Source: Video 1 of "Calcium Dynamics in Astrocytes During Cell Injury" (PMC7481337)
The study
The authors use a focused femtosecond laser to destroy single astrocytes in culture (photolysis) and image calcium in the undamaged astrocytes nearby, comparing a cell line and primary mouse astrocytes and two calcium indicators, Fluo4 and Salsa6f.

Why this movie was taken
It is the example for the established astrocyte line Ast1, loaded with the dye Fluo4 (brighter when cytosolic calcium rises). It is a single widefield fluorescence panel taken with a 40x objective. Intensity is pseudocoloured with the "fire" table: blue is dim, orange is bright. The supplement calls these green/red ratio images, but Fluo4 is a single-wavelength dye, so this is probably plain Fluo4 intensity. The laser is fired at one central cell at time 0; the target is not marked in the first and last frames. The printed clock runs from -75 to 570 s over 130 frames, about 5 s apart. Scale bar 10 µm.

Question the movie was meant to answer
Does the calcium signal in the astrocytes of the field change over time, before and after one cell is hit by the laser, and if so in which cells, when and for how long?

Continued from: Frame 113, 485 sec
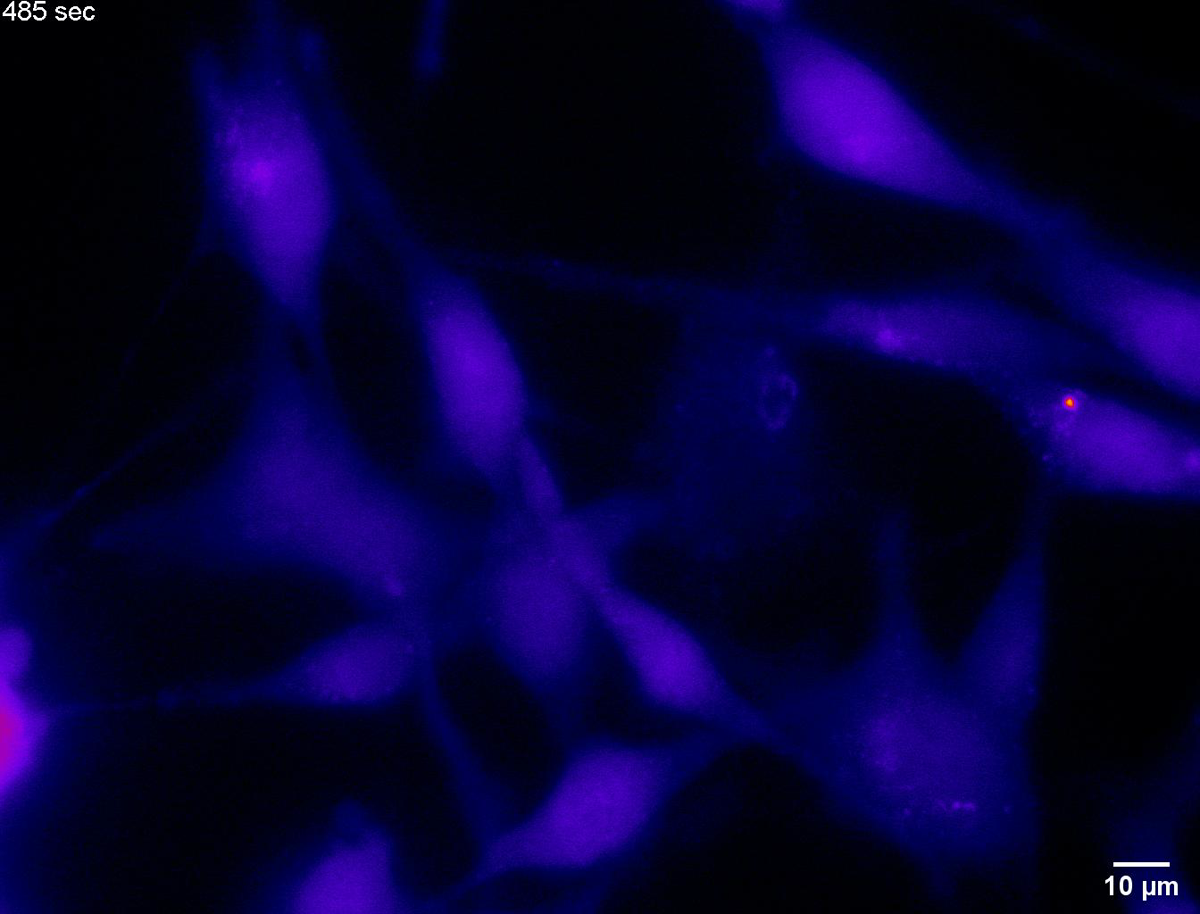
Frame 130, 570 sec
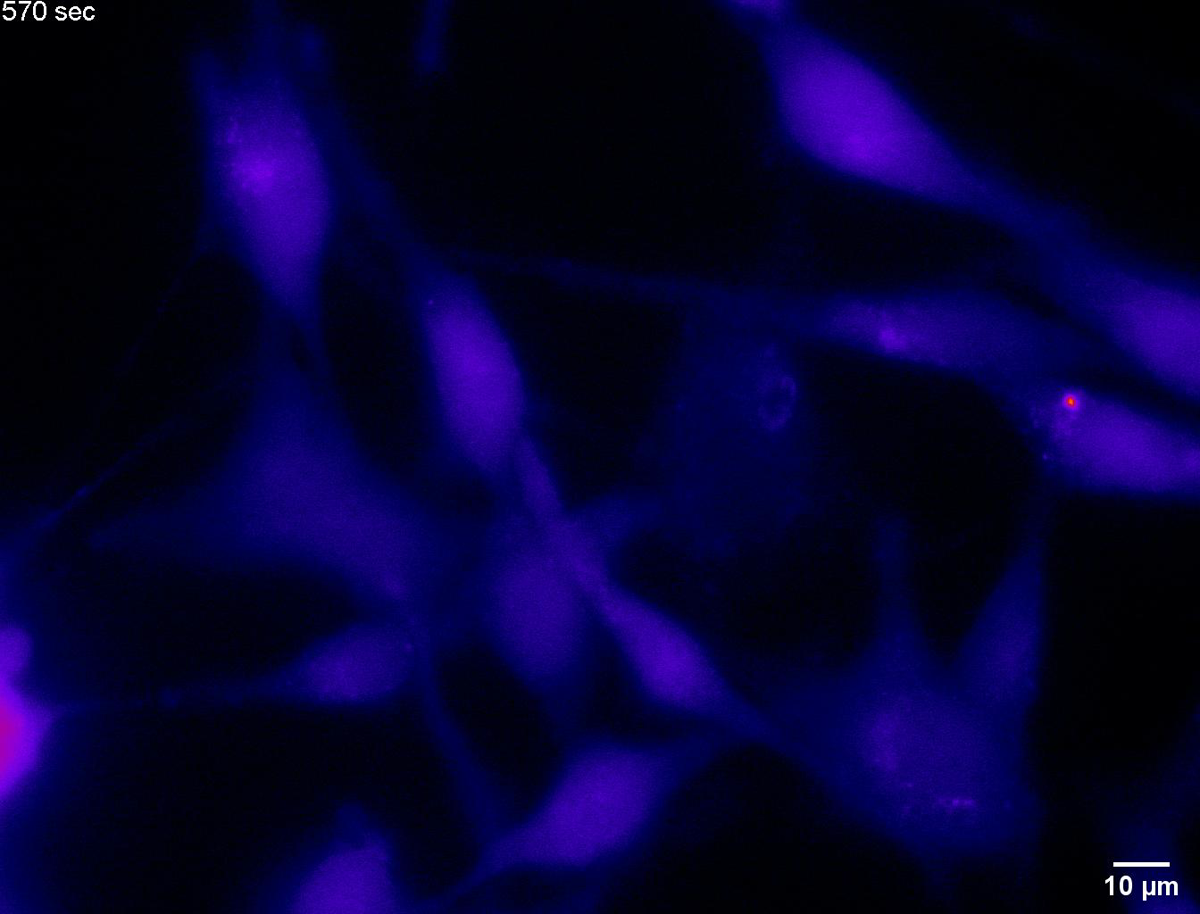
The surviving astrocytes stay quiet to the end of the recording. None fires a clear calcium transient in these last 85 s, so the lull has lasted about 335 s, with calcium probably near rest in most cells. All survivors dim by about 4 to 12%, most in the broad left-hand cell, and the bright debris speck dims too, so bleaching or a small focus change explains this better than calcium clearance. The dead cell's ring keeps its size. The survivors keep their dye, with no sign of spreading death.

Over the whole movie, the injury-linked response is the near-synchronous rise at time 0, which mostly recovers within about 50 s. The separate transients before the shot and again until about 235 s look spontaneous. The later silence could follow falling ATP, receptor desensitisation or depleted stores, but also long illumination or calcium buffering by Fluo4; without an uninjured control, it cannot be credited to the injury. The spindle cell bordering the dead cell has drawn its near end back by about 10 µm since the first minutes after the shot, the only clear change of position among the neighbours of the dead cell.

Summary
Resting astrocytes keep cytosolic calcium low by pumping it into the endoplasmic reticulum or out of the cell; IP3-triggered release can raise it briefly. From -75 to -10 s, these astrocytes fired separate, patchy transients, two cells firing twice about a minute apart, and the broad central cell was highly active from about -25 s. The laser destroyed that cell: by 0 s it had lost at least 40% of its Fluo4 signal and by 10 s about two thirds, leaving a ghost. Most neighbours were bright at 0 s, some about 125 µm away, and one about 150 µm away peaked at 5 s; they then dimmed at cell-specific rates, mostly recovering within about 50 s. Spilled ATP, a mechanical shock or gap-junction coupling could have carried the signal; a speed of at least 25 µm/s exceeds ATP-borne waves in other astrocyte cultures (9 µm/s, PMC5640625), but the movie cannot separate the routes. From about 45 to 235 s, individual cells fired smaller transients without an outward order, over a slow shared rise in several cells that peaked at about 140 to 180 s. No clear transient followed until 570 s. There was no visible spread of death. Slow dimming below the starting level probably includes bleaching or dye loss, and field-wide brightness steps from 425 to 485 s also occur in the dead cell.

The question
Yes: calcium changes before and after the hit. Before it, most cells flare one after another (-70 to -10 s). At the hit, the frames from -5 to 0 s show a rise across most survivors, including the previously dim upper-left and quiet left spindle, lower and large lower-right cells. Two cells were already rising by -10 s. The 10 to 50 s frames show recovery; separate transients follow until about 235 s, then quiet. The movie answers when and which cells clearly, but cause only partly: the synchrony links the rise to the shot, while later activity and silence lack an uninjured control. Sampling every 5 s hides most of the propagation, and clipping hides some peaks.

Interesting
The spindle cell bordering the dead cell withdrew its near end by about 10 µm, mostly between 100 and 400 s, while the dead cell's ring stayed in place. I am confident of the movement but not its cause: release from a lost neighbour, active retraction or ordinary migration. Longer imaging before a shot, and sham shots, would separate these.

The network stayed quiet for about 335 s after firing repeatedly, apart from a weak rise in one narrow cell at about 320 to 350 s. The silence is clear, its cause unknown: receptor desensitisation, depleted stores, phototoxicity or Fluo4 buffering. Unshot and sham-shot controls, then late ATP or ionomycin, would test responsiveness and calcium reserves.

The lower-left edge cell became brighter from about 50 to 260 s while others dimmed. The lobe beside it kept a constant signal, and its body later showed a clear outline and a process, so it most likely moved into view or focus; sustained high calcium is less likely but not excluded. Ratiometric Salsa6f and a wider field would separate these.

